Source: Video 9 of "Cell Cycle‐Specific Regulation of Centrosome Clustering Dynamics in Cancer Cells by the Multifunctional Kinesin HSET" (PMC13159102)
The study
The authors ask how HSET, a motor protein that moves toward microtubule minus ends, affects centrosome material in human cancer cells. They use cell lines, purified proteins and simulations. CDK5RAP2 is a protein of the pericentriolar material, the matrix around centrioles.

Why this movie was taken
It is one of three conditions compared by live confocal imaging in U2OS cells: CDK5RAP2 alone, CDK5RAP2 with HSET, and both with rapamycin. This is the second. The cell is transfected with mNeonGreen-FKBP-CDK5RAP2 (green) and mCherry-FRB-HSET (no separate red channel is evident in the frames seen). Rapamycin, which would link the FKBP and FRB tags, is not added, and there is no cold treatment. Coloured lines are Imaris software tracks, coloured by track displacement length (violet low, red high); they are not fluorescence. Single panel. Scale bar 5 µm. The clock starts at 0:00; its last value is partly covered but appears to be 87:05, probably min:s.

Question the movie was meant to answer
How do CDK5RAP2-labelled objects behave over time in a cell also expressing added HSET, without rapamycin?

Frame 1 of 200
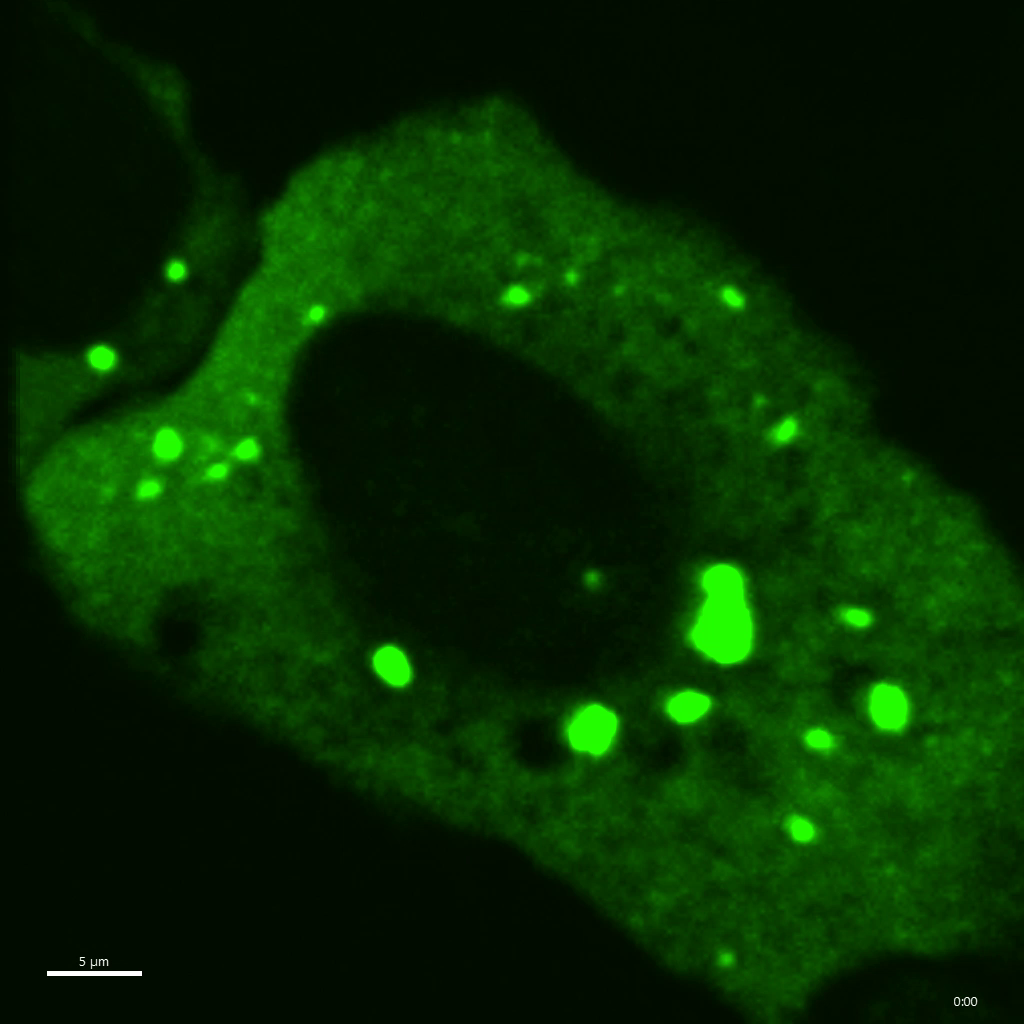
This U2OS cell is in interphase, and it has packed overexpressed CDK5RAP2 into many separate cytoplasmic bodies while a dilute pool remains in the cytosol and is largely excluded from the intact nucleus. Normally CDK5RAP2 helps build the pericentriolar matrix around centrioles and recruits and activates γ-tubulin complexes, so microtubules grow out with their minus ends near the centrosome. An interphase cell has one centrosome, or a duplicated pair, yet this one holds well over a dozen bodies. Most are therefore probably ectopic assemblies without centrioles, although no centriole marker is present to identify the real centrosome.

The bodies range from about 1 µm or less to a two-lobed mass roughly 5 µm long beside the nucleus. That mass could be two assemblies fusing, two pressed together, or one irregular aggregate; a single frame cannot say. The largest bodies cluster on one side of the nucleus, with smaller ones scattered toward the periphery.

HSET, a kinesin-14, crosslinks and slides microtubules toward minus ends, so if the bodies nucleate or capture microtubules it could draw them together. Its tail binds CDK5RAP2 directly (PMC4802056), so added HSET may already sit on some bodies. Without rapamycin it is simply not forced onto them. HSET also carries a nuclear localisation signal and can enter the nucleus in interphase (PMC6534603), so the cytoplasmic share is unknown. Neither HSET nor microtubules are visible here.

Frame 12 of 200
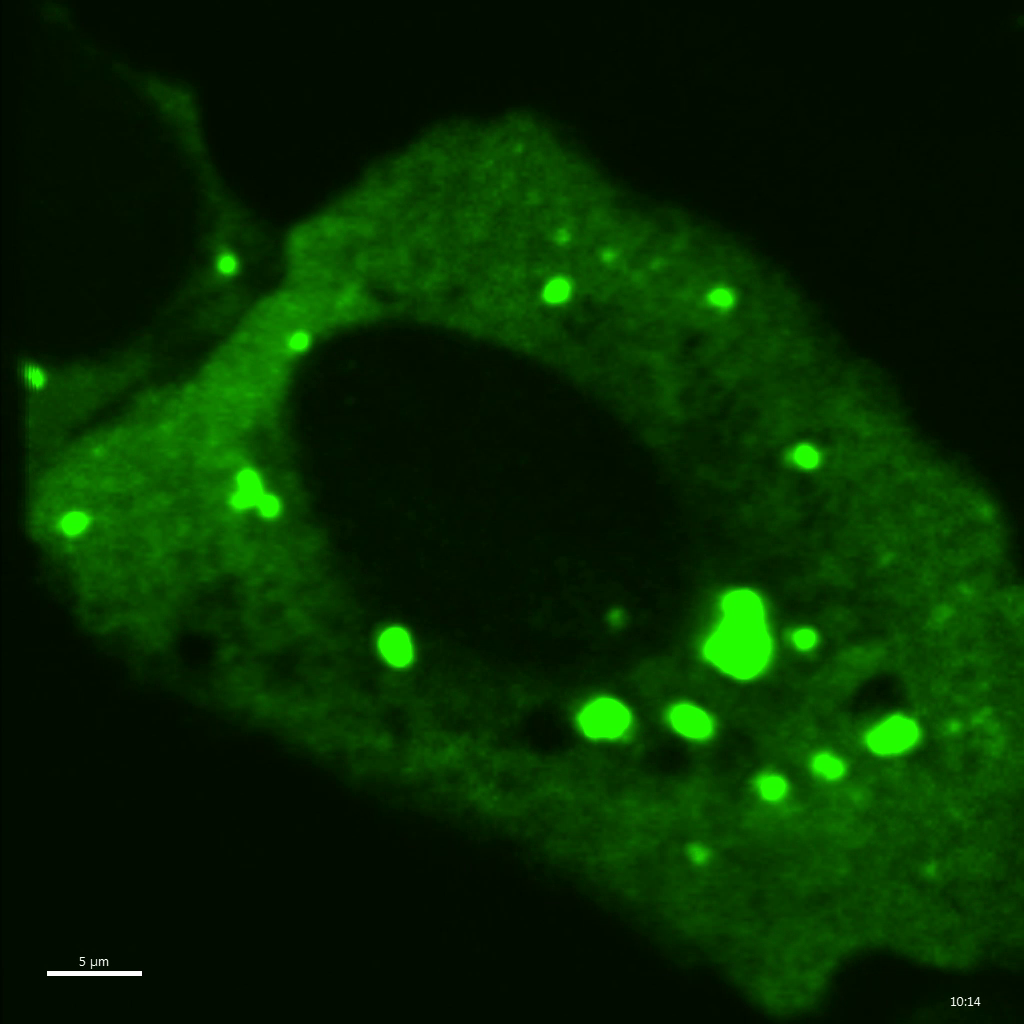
The CDK5RAP2 bodies are gathering locally, but they have not collapsed to one centre. Left of the nucleus, a larger body jumps about 3 µm within the first two minutes to meet a smaller one; a third hovers nearby and touches them only by 10:14. The trio keeps distinct lobes, so this is contact without full coalescence. The two-lobed mass also keeps its waist, which suggests the material is viscous or gel-like.

Across the nucleus, one small body halves its distance to that mass (about 7 to 3.5 µm), two others draw closer together, and a peripheral one moves nearly 6 µm inward. Yet a fourth body near the trio travels about 4 µm outward to the cell edge, so there is no single inward flow.

Paired approaches that start and stop would fit microtubules linking neighbouring bodies, with HSET or endogenous dynein pulling. Diffusion and cytoplasmic drift remain possible, and this condition alone cannot assign the force to HSET.

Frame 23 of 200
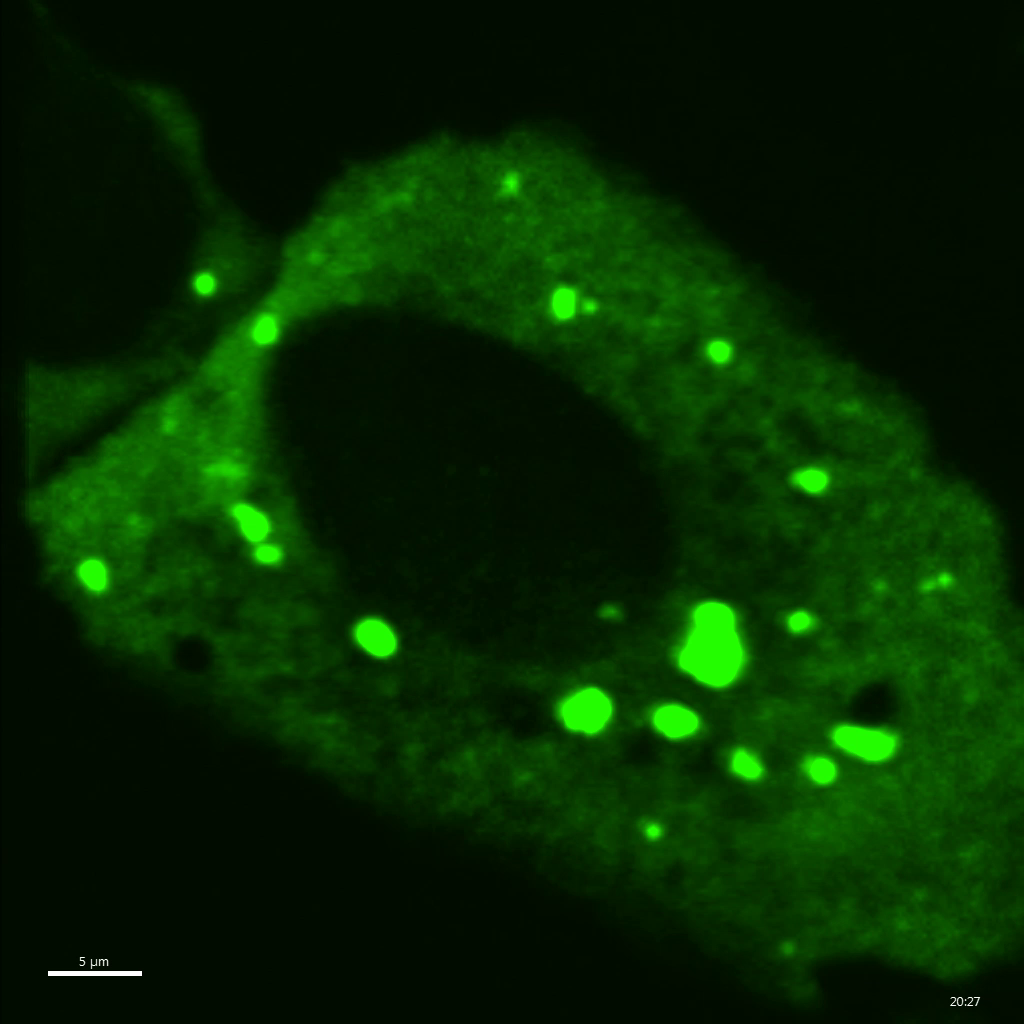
The CDK5RAP2 bodies keep meeting their neighbours, but most contacts do not last. In the trio beside the nucleus, two members now form one compact or elongated body, probably partly fused, while the third pulls off to nearly 3 µm and then drifts back. The small body that had neared the two-lobed mass has retreated from 3.5 to about 5 µm. Of the paired bodies on that side, one leaves its partner and briefly comes up against the larger body beside the vacuole, then a gap reopens. Touching therefore does not commit bodies to coalescing.

The vacuole-side body lengthens to about 3.5 µm, so it is either being deformed or turning in the plane. The two-lobed mass still keeps its waist, as slow, gel-like material would. Larger bodies mostly shift about 1 µm along with the nucleus, which is cell drift; smaller ones wander independently.

Such reversals suggest weak or competing forces, perhaps transient microtubule links opposed by other motors, though random motion could also explain them.

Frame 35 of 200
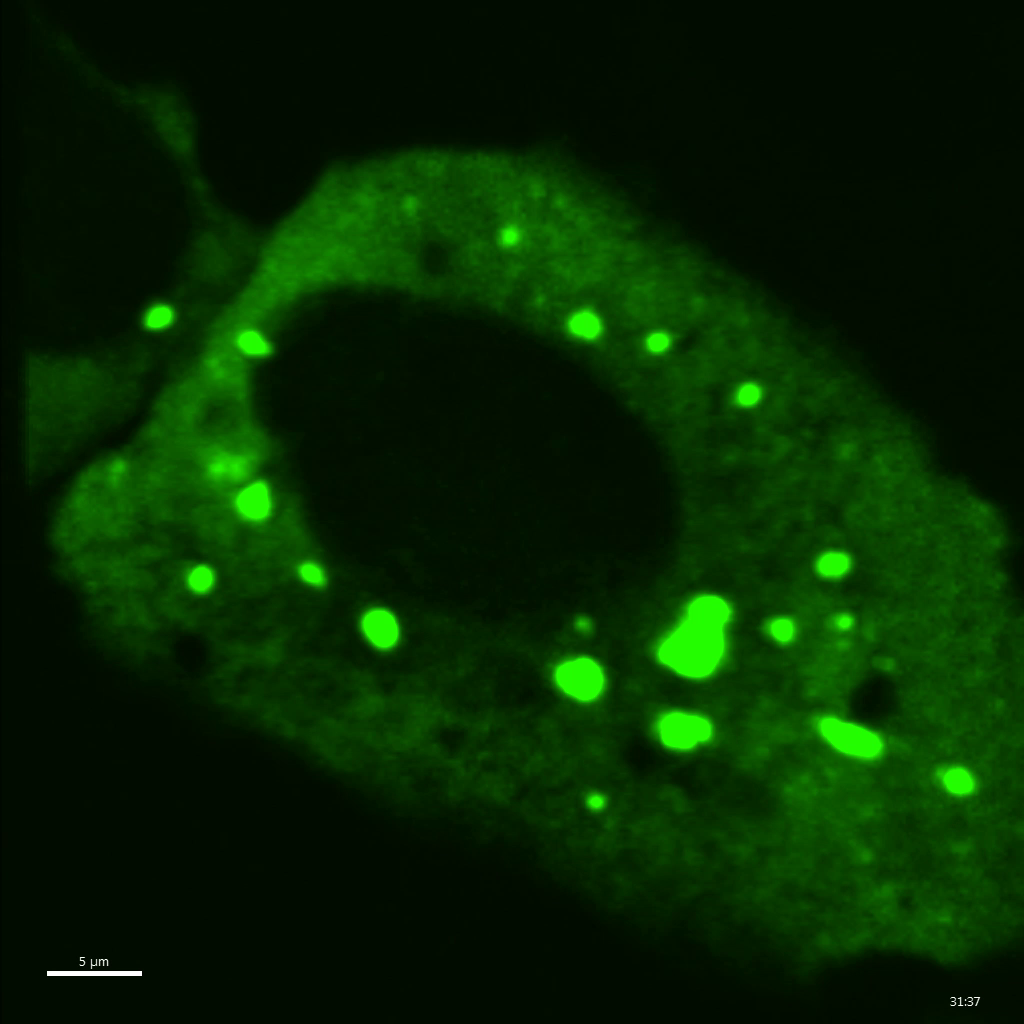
The CDK5RAP2 bodies now show a contact that lasts. Beside the two-lobed mass, a small body closes about 4 µm on a larger neighbour in under 6 minutes, touches it near 26:00, and by 29:45 the pair reads as one elongated body that still bears a lobe. Incomplete rounding again fits viscous, gel-like material, though tight adhesion without mixing would look similar. On the opposite side of the nucleus, the joined pair has become compact, which strengthens the case for fusion, while the third member breaks away to about 5 µm.

Peripheral bodies also move inward: the one that had travelled to the cell edge returns steadily by nearly 6 µm, only partly explained by edge retraction, and two others approach the mass's side of the cell. Such sustained runs probably reflect minus-end-directed transport, by dynein or HSET. Yet a small dot separates from its partner to 4 µm, and between 20:27 and 21:23 the body near the vacuole disappears as one of the same size appears about 8 µm farther out, probably the same body after a fast outward jump, which would need a plus-end motor or sliding microtubules. Convergence therefore remains local.

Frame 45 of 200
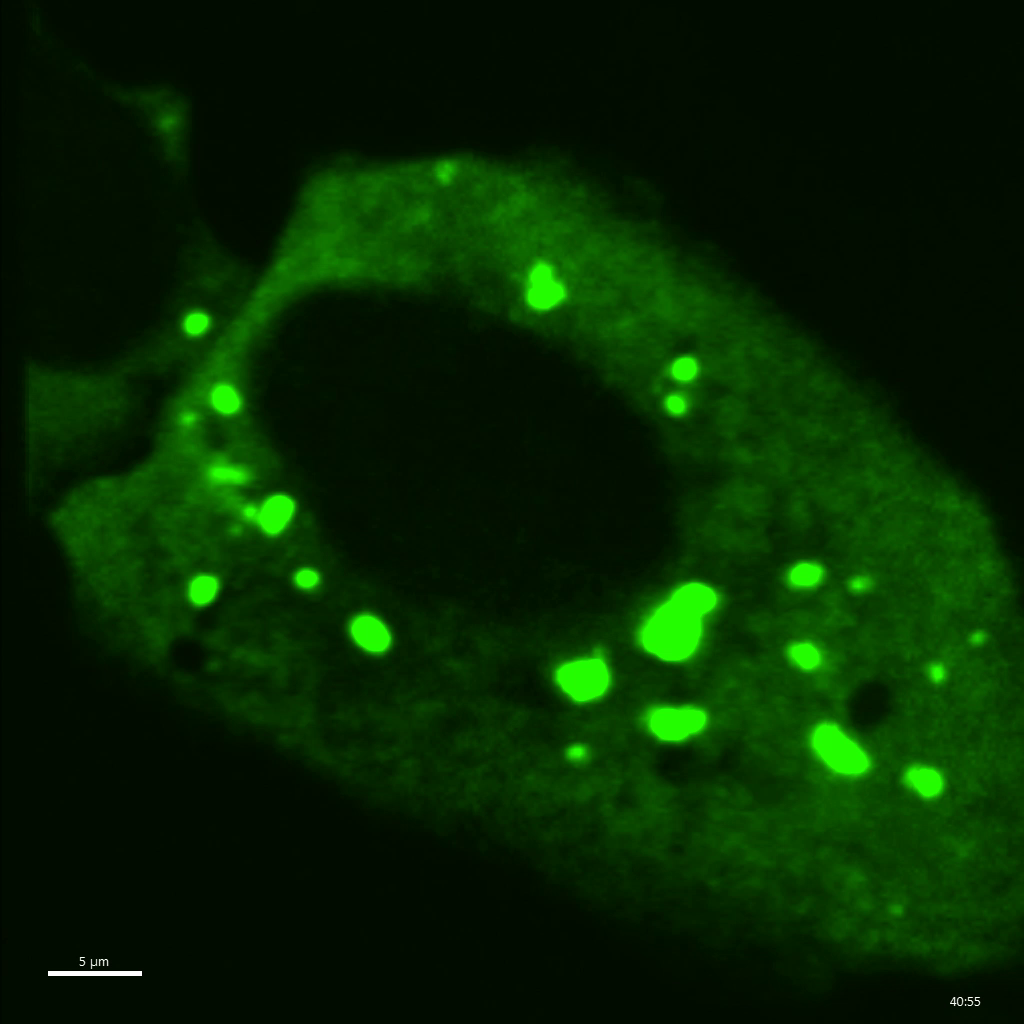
The CDK5RAP2 bodies keep converging in local pairs, and the outcomes differ. Above the nucleus, a small body travels from about 6 µm to a larger neighbour, reaches it near 38:07, and by 40:55 they form one lobed cluster. Its lack of rounding again fits adhesion or slow fusion of gel-like material. Nearby, two bodies close from about 5.5 to 2.3 µm in under 3 minutes, then stall at about 2 µm while swivelling around each other. A fast approach and then a held gap would fit a pull along linking microtubules against some spacer or opposing force, though with microtubules unseen that is a guess.

Beside the two-lobed mass, a small dot meets a neighbour by 33:28, stays within reach until about 36:16, then appears to leave toward another body. Some contacts therefore remain reversible. The mass keeps its waist, and the elongated body below it has not rounded in some 11 minutes, so relaxation is slow. Two small dots at the right periphery now come into view, perhaps from another focal plane.

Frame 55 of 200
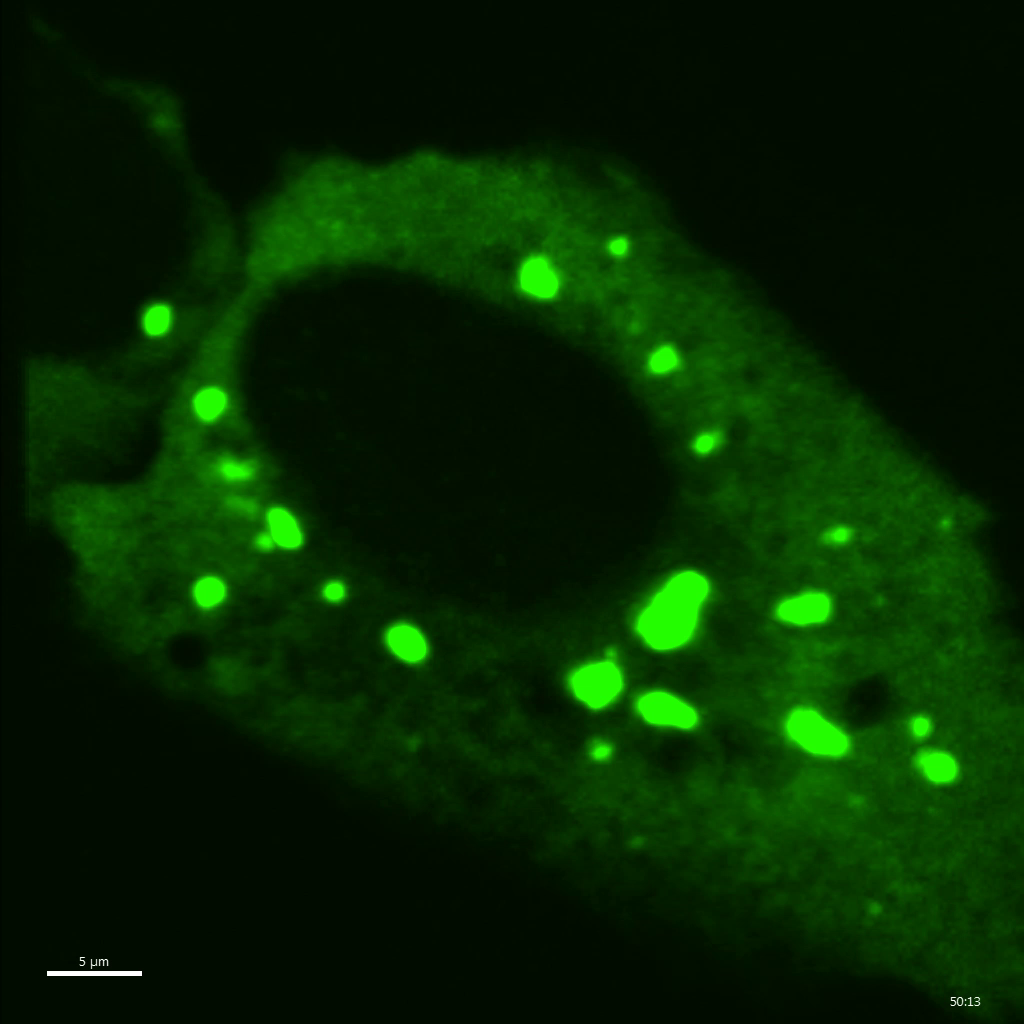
The CDK5RAP2 bodies show both coalescence and reversal. Two medium bodies beside the two-lobed mass close from about 4.3 µm to touching by 45:34, split across a thin gap at 47:25 while swinging round each other, then rejoin by 48:21 and stay one elongated body at 50:13. Early contact therefore seems to be weak adhesion that can fail before it holds.

Near the vacuole, two small dots converge from almost 4 µm and merge by about 48:21 into one compact dot. The cluster above the nucleus looks rounder at 50:13 and has no separate lobe left, so joining has held for some 9 minutes. It was clearly elongated again at 45:34–46:29, however, about 1.6 times longer than wide, so its outline follows its orientation and does not prove that it has mixed. The elongated body below the mass stays unrounded. The tiny pair may relax faster because it is small, as viscous material would.

The pair stalled at 2 µm springs apart to nearly 6, returns to 2.5 and parts again to about 5 µm. Such rapid reversals probably reflect competing microtubule motors, so the 2 µm gap was not a stable link. HSET's share remains untested here.

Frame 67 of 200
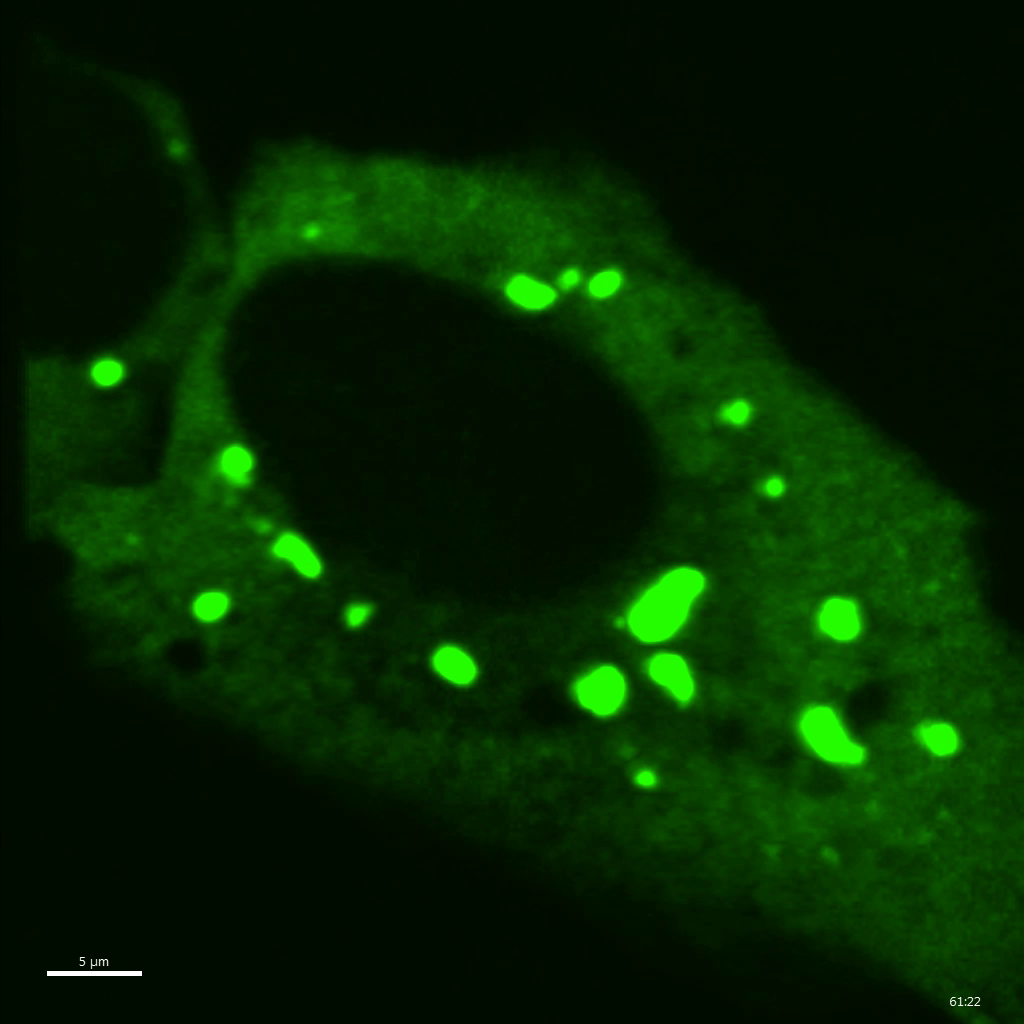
The CDK5RAP2 bodies are exchanging partners as well as coalescing. Above the nucleus, a medium body first draws within about 2.7 µm of one neighbour, then leaves it and travels some 5 µm toward the large compact body, with a small dot settling between them. All three line up by 59:30 without merging. The abandoned neighbour instead closes on another dot, from about 8.5 to 4.4 µm.

Near the vacuole, a small dot leaves its peripheral partner and, between 55:47 and 59:30, is captured by the larger body, remaining as a tail. Beside the nucleus on the opposite side, a body moves about 3 µm onto a smaller one and appears to join it. Such directed transfers probably reflect microtubule links being broken and remade, by HSET or other motors.

The pair joined near 48:21 looks round at 61:22 but was still elongated at 59:30, so turning end-on could explain this as well as relaxation. The elongated body below the two-lobed mass turns and nearly reaches it, still unrounded.

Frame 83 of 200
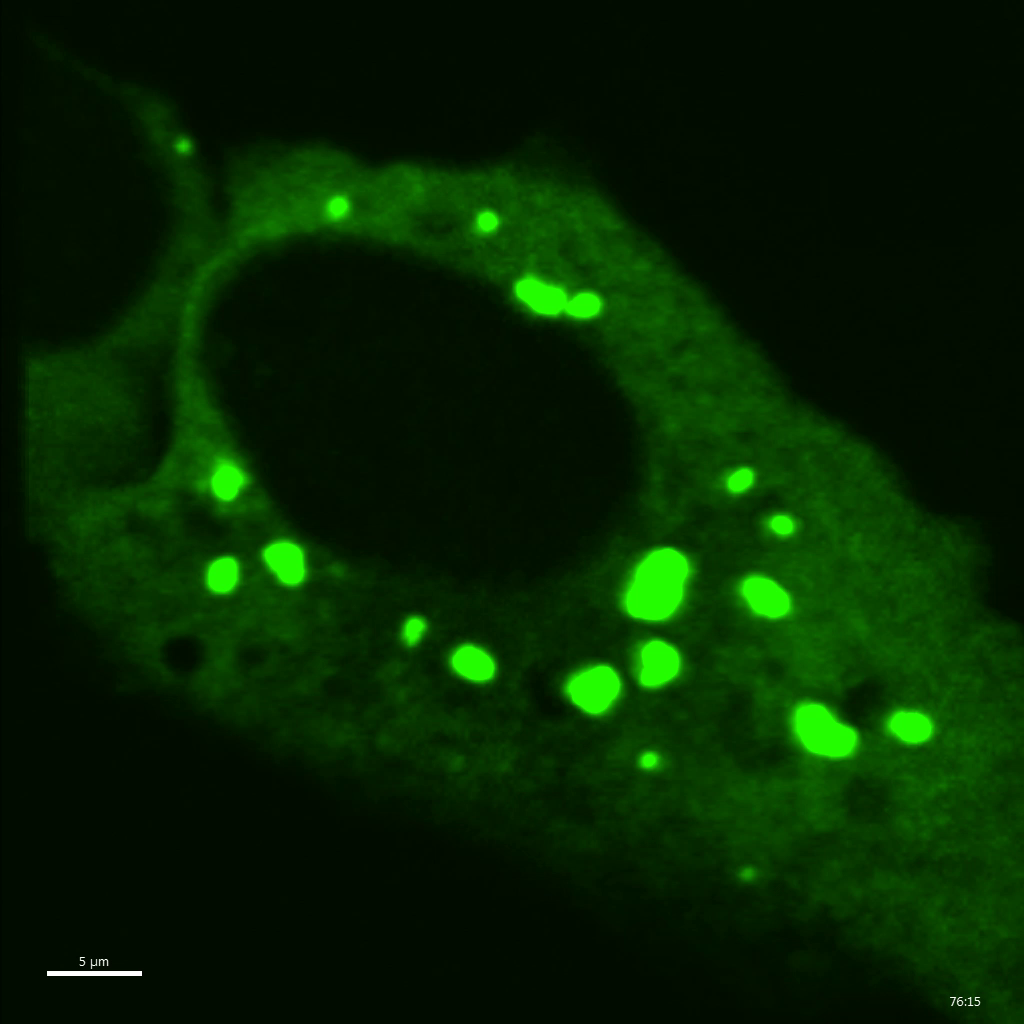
The CDK5RAP2 bodies are still drawing together in neighbourhoods, and a contact with the largest mass fails. The unrounded body below the two-lobed mass presses against it from 63:14 to about 66:01 but is separate by 68:48, so even this contact did not commit them to coalescing. Both shorten after release. The mass goes from about 5 to 4.2 µm long and loses most of its waist, with much of the change falling between 69:44 and 71:36. That is abrupt after an hour of elongation, so tilting, or recoil once a pull was released, fits better than slow viscous relaxation alone. The lower body's outline keeps fluctuating, which also points to turning.

Above the nucleus, the medium body first backs off to about 5 µm, then returns to touch the large one by 71:36; a narrow neck at 76:15 suggests adhesion without mixing. The dot between them brushes the large body at 63:14, then departs several micrometres.

To the right of the nucleus, one small body covers about 5 µm in under 2 minutes, halving its separation from a neighbour, whereas a larger body gains about 3.5 µm on the mass more gradually. The abrupt run suggests motor transport along microtubules, while the slower approach could reflect sustained weak pulling or drift. Neither can be assigned to HSET.

